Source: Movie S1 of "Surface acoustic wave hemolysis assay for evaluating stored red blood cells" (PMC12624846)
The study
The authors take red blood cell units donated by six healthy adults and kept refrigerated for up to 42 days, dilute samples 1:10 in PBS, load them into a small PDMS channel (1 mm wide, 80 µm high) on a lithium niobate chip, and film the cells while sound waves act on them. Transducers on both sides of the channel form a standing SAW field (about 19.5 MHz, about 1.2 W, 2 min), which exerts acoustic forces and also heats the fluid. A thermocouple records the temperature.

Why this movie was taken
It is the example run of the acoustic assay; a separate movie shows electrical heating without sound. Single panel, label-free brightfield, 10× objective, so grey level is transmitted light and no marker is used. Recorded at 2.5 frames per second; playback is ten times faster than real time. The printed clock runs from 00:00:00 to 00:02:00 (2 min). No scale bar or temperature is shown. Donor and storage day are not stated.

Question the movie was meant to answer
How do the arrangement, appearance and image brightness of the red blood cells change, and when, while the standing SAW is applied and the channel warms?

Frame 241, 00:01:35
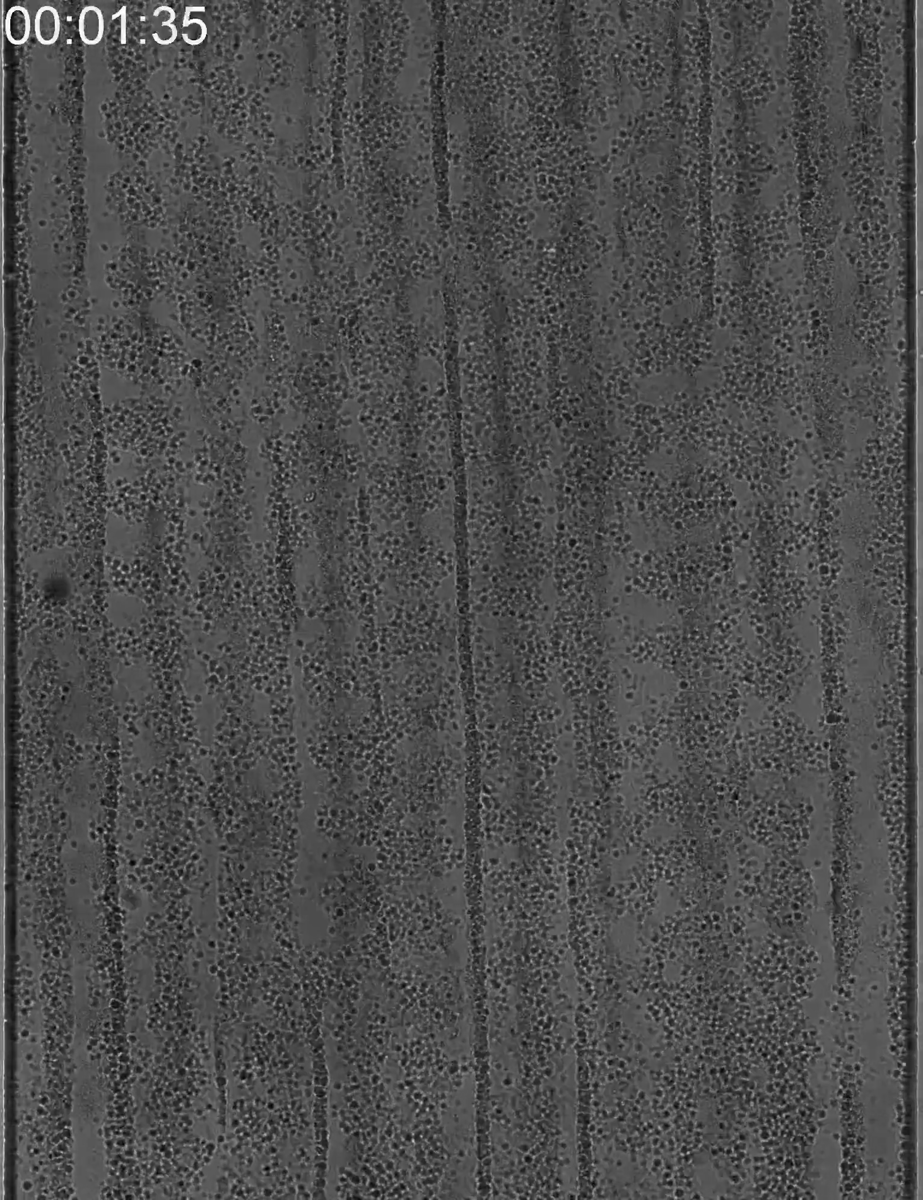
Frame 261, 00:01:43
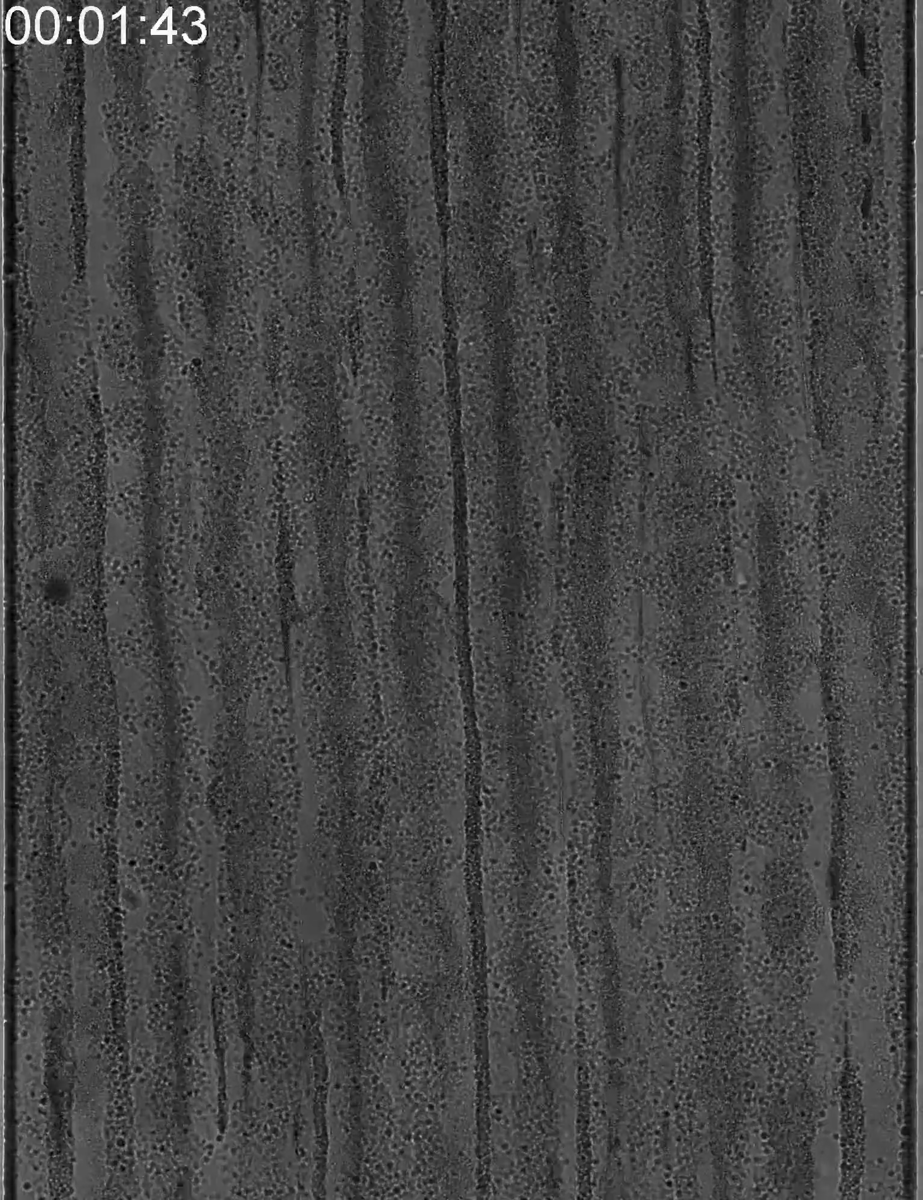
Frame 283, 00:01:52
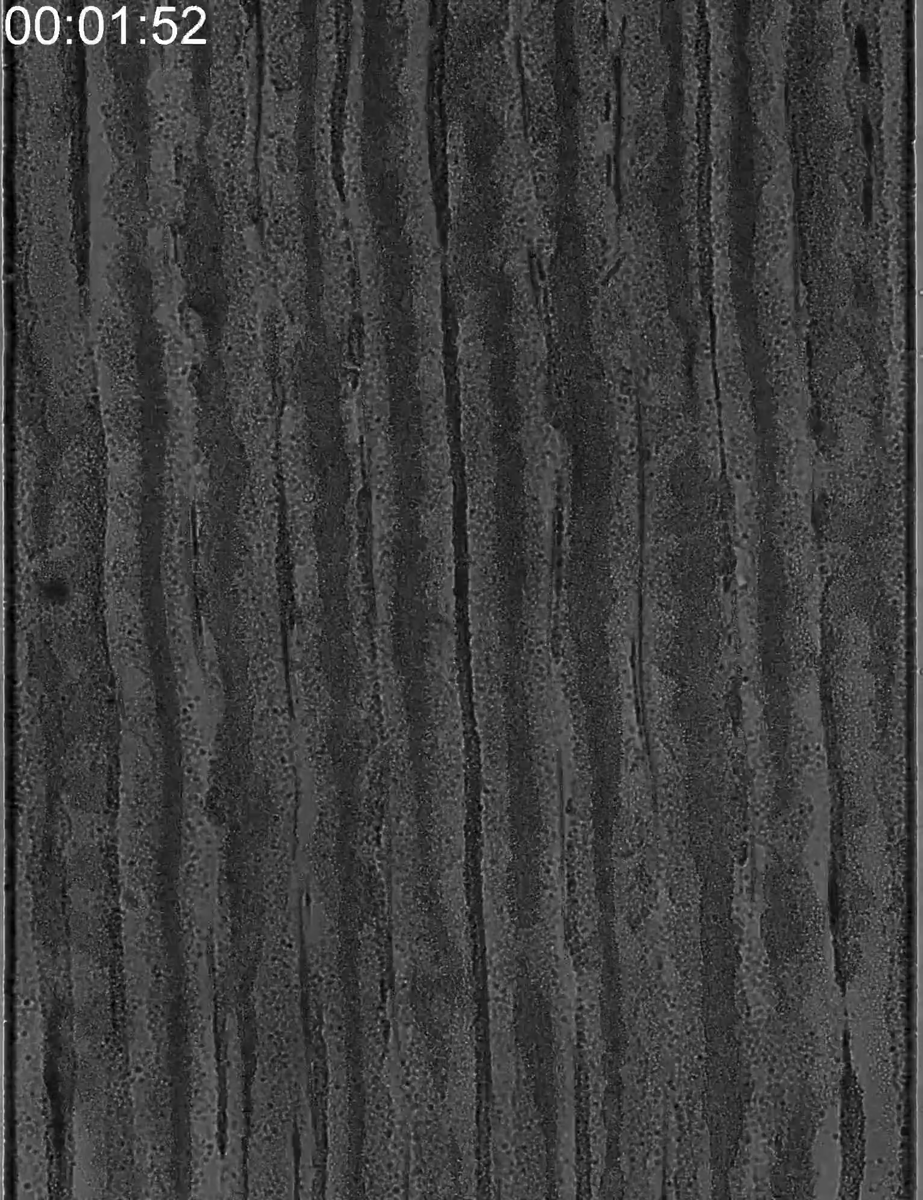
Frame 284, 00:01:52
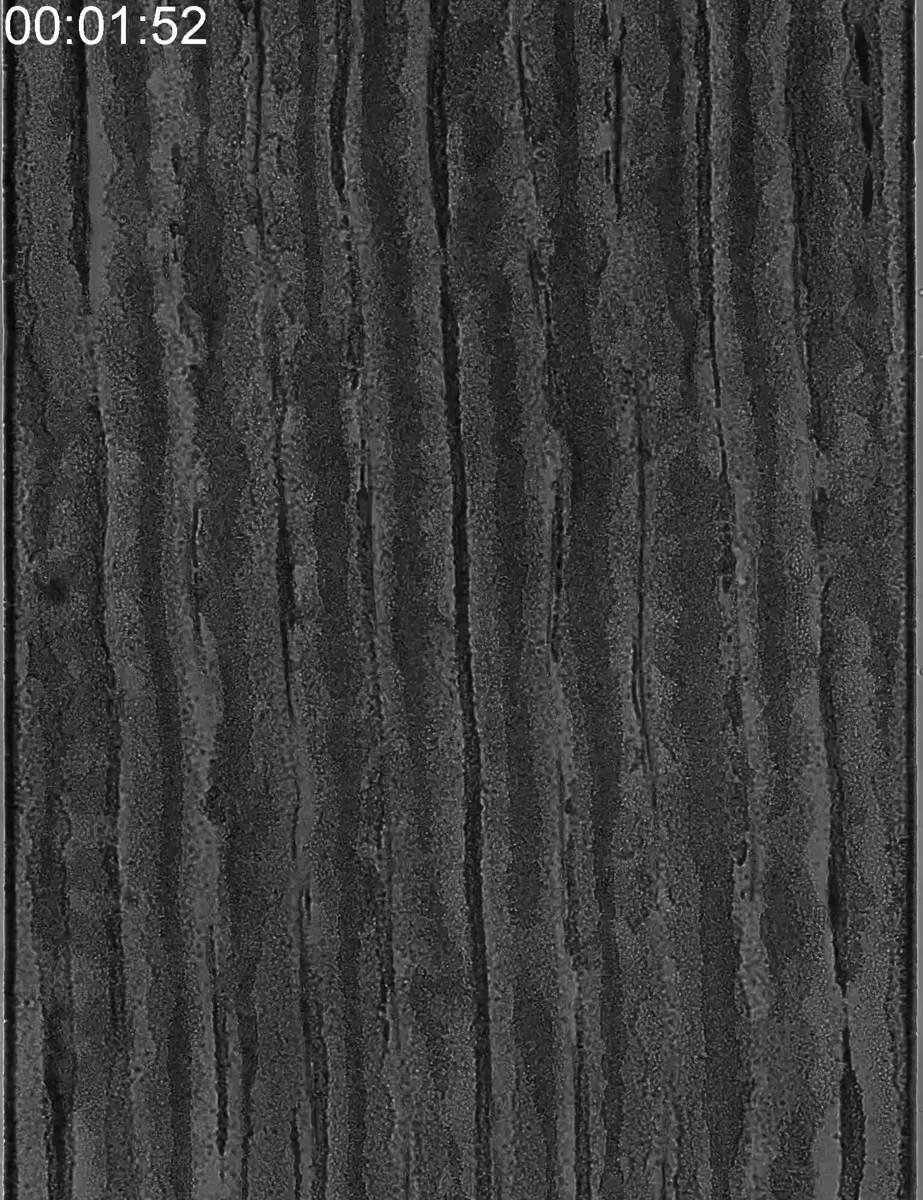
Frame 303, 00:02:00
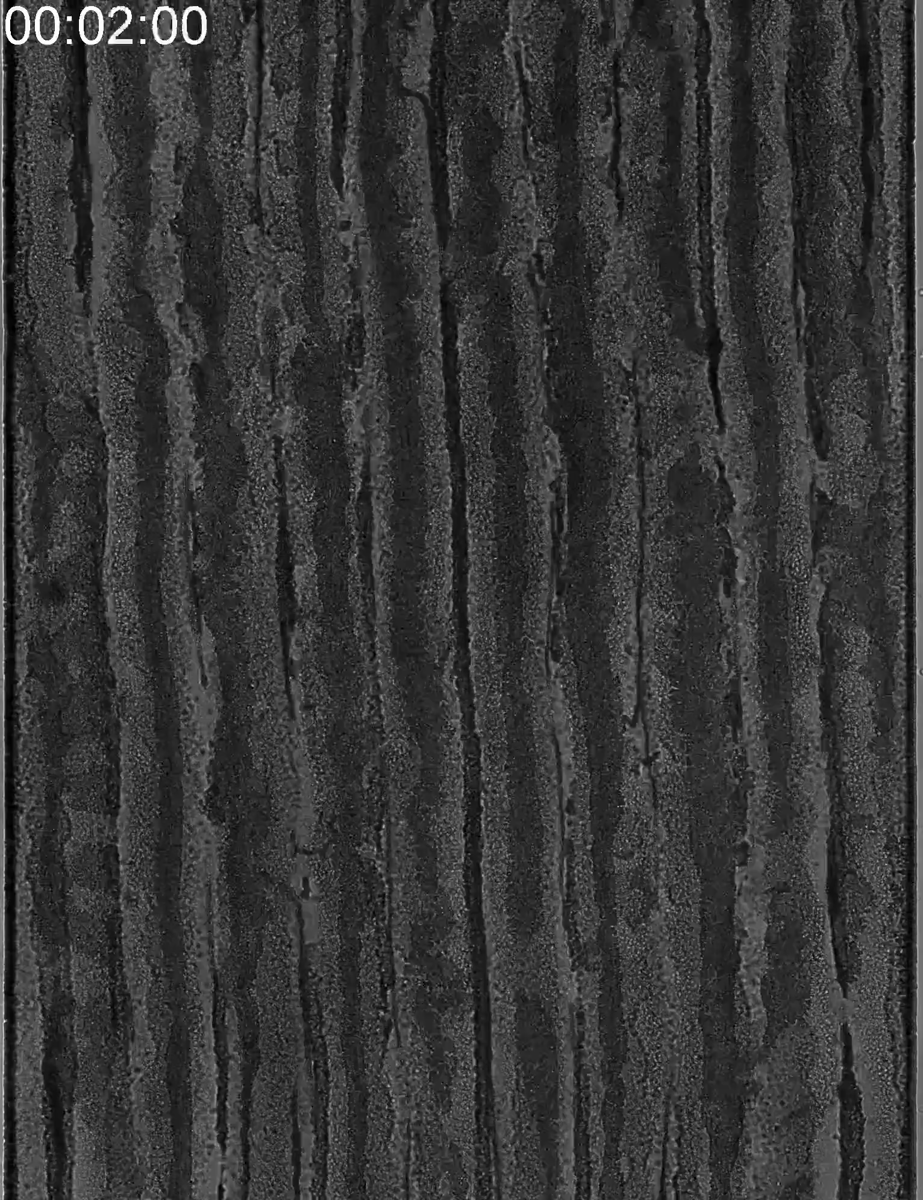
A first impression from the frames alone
Lysed material builds a second set of bands between the nodal files, possibly ghosts with changed acoustic contrast. After most cells have faded, blurred streaks sharpen, darken and widen into continuous fine-grained bands about 100 µm apart, between the dark files that probably mark nodes. Simple release of haemoglobin should even the channel out, yet lateral order increases. Established: an intact red cell is denser and stiffer than saline and moves to pressure nodes, while the direction of force on a particle depends on its density and compressibility. Inference: emptied ghosts or lipid-rich fragments may have near-zero or reversed contrast, or may collect at another height. A real reversal would let sound sort ghosts from aggregates and act as a label-free readout of cell emptying. Caution: intact cells already formed grainy bands between dark columns at 13–26 s, so a second height needs no change of sign.

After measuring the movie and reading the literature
Late bands are probably clotted protein, not moving ghosts
In one filmed run, after heated red cells burst in a sound field, dark stripes grow between the old cell lines while the visible emptied cells stay almost still, so the stripes are best explained as spilled protein clotting in the field, a phase the paper already pictures.

First, the limits: one sound movie, no focal stacks, no known node positions and no label for protein. What the dark material is, and the sign of the force on it, cannot be tested here.

When stored red cells are heated by sound they line up, empty, and finally the channel darkens. The first reader saw that this last step is not even: dark stripes grow between the narrow cell lines. That is true. Lateral order is lowest near frame 235, then more than doubles, with a pitch near 100 µm. Cores lose about 34 grey levels, the spaces between about 11. A compression step at frame 283 affects fine grain, but the stripes are growing about 45 frames earlier.

The proposed cause, emptied cells moving because their acoustic contrast has changed, does not fit. Within the future bands, 242 of 296 image patches of ghosts could be followed from frame 235 to 259; 231 of 242 stayed within one pixel, while a third of the final band contrast appeared. Eleven moved further and 54 were lost. A two-pixel test shift was detected in every core patch, and real movement during patterning was detected too. Around lysis there is a drift toward the later bands, but it is under a tenth of a pixel; later it is absent or slightly away. Places with few cells also darken, though they lie in bands somewhat less often. Fragments too small to see are not excluded.

The stripes do not match the grainy columns of 16 and 23 s, though they overlap weakly with grainy areas at 58 s. Relative to 429 points on strong surviving files they sit about half a pitch away: the same sign in 4 of 4 row blocks and 10 of 10 column blocks, one nearly zero, p about 0.01. A looser test with weak files was ambiguous.

Heating without sound, one movie, darkens strongly without bands, and the paper's still agrees (Fig. S3A). So heat can account for the darkening and sound is the likely organiser. The best reading, inferred, is released haemoglobin and other protein precipitating and being arranged by the field. The paper shows this as 'protein precipitation' at 83 °C (Figs 1A, S2A, S4B), and a sister paper, PMC12728720, reports nodal protein aggregation even in cell-free plasma.

What is left is a small detail not found in the text read: precipitate lies between surviving files rather than on them. Traps at another height or streaming could do this; neither was tested. The finding is real but largely known, and its proposed cause is not supported.

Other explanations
1) Ghosts or fragments with changed contrast migrate into bands. Against: counts above; bands are tens of pixels wide, ghost shifts are mostly zero. For: tiny drift toward the later bands around lysis, 0.043 +/- 0.010 px (frames 215-221) and 0.044 +/- 0.014 px at band edges (frames 221-235). It is under 0.1 px, too small to build a band, and later drift is zero or slightly away (between bands -0.082 +/- 0.023 px, frames 235-259). Whole resolvable ghosts about 3%; invisible fragments about 5%. 2) Old grainy columns at another height. Against: no match with frame 40 or 60 grainy areas. For: frame 148 grainy areas overlap the bands weakly (-1.25 against -0.26 +/- 0.43), and the same height could hold new material. About 5% for the same cells. 3) Precipitation where haemoglobin or heat is greatest, without force on the precipitate. For: darkening correlates with dark areas at frames 215 (r 0.29) and 235 (r 0.47; bands may already have begun), and ghosts are themselves laid out by sound. Against: cell-poor gaps darken. About 10%, and may act together with the main explanation. 4) Codec, focus or display: about 2%.

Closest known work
Nearest: PMC12728720 (opened, passages), same group, 19.5 MHz, two identical IDTs, 80 µm chamber: released protein denatures, precipitates and aggregates along nodes in whole blood, and cell-free plasma goes straight to precipitation, measured on nodal lines. Same: event and explanation. Differs: sample; its figures and movies were not seen, so an offset there is unknown. PMC12624846 (source, opened): pictures the bands. PMC13028610 (opened, passages): simulated standing-SAW fluid motion with height-dependent pressure and floor streaming; relevant to the offset, but no protein and no stable relocation. PMC3706277 (listing only): engineered negative-contrast particles. Left as new: only the about half-pitch offset between precipitate bands and surviving files, in one movie.

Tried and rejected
First offset histogram with weak files: ambiguous, replaced by strong files with a shift null. Autocorrelation pitch comparison: too weak. First motion script gave no output; replaced by template matching and split by band zone with a synthetic shift. That shift tests the matcher, not the codec. Motion after frame 259: frames 259-265 give 250 of 294 core patches at zero, frames 265-271 only 185 of 266 with 243 within 1 px; by then the texture may be precipitate rather than ghosts, so no claim is made there. Fine-grain texture was not interpreted because of compression.

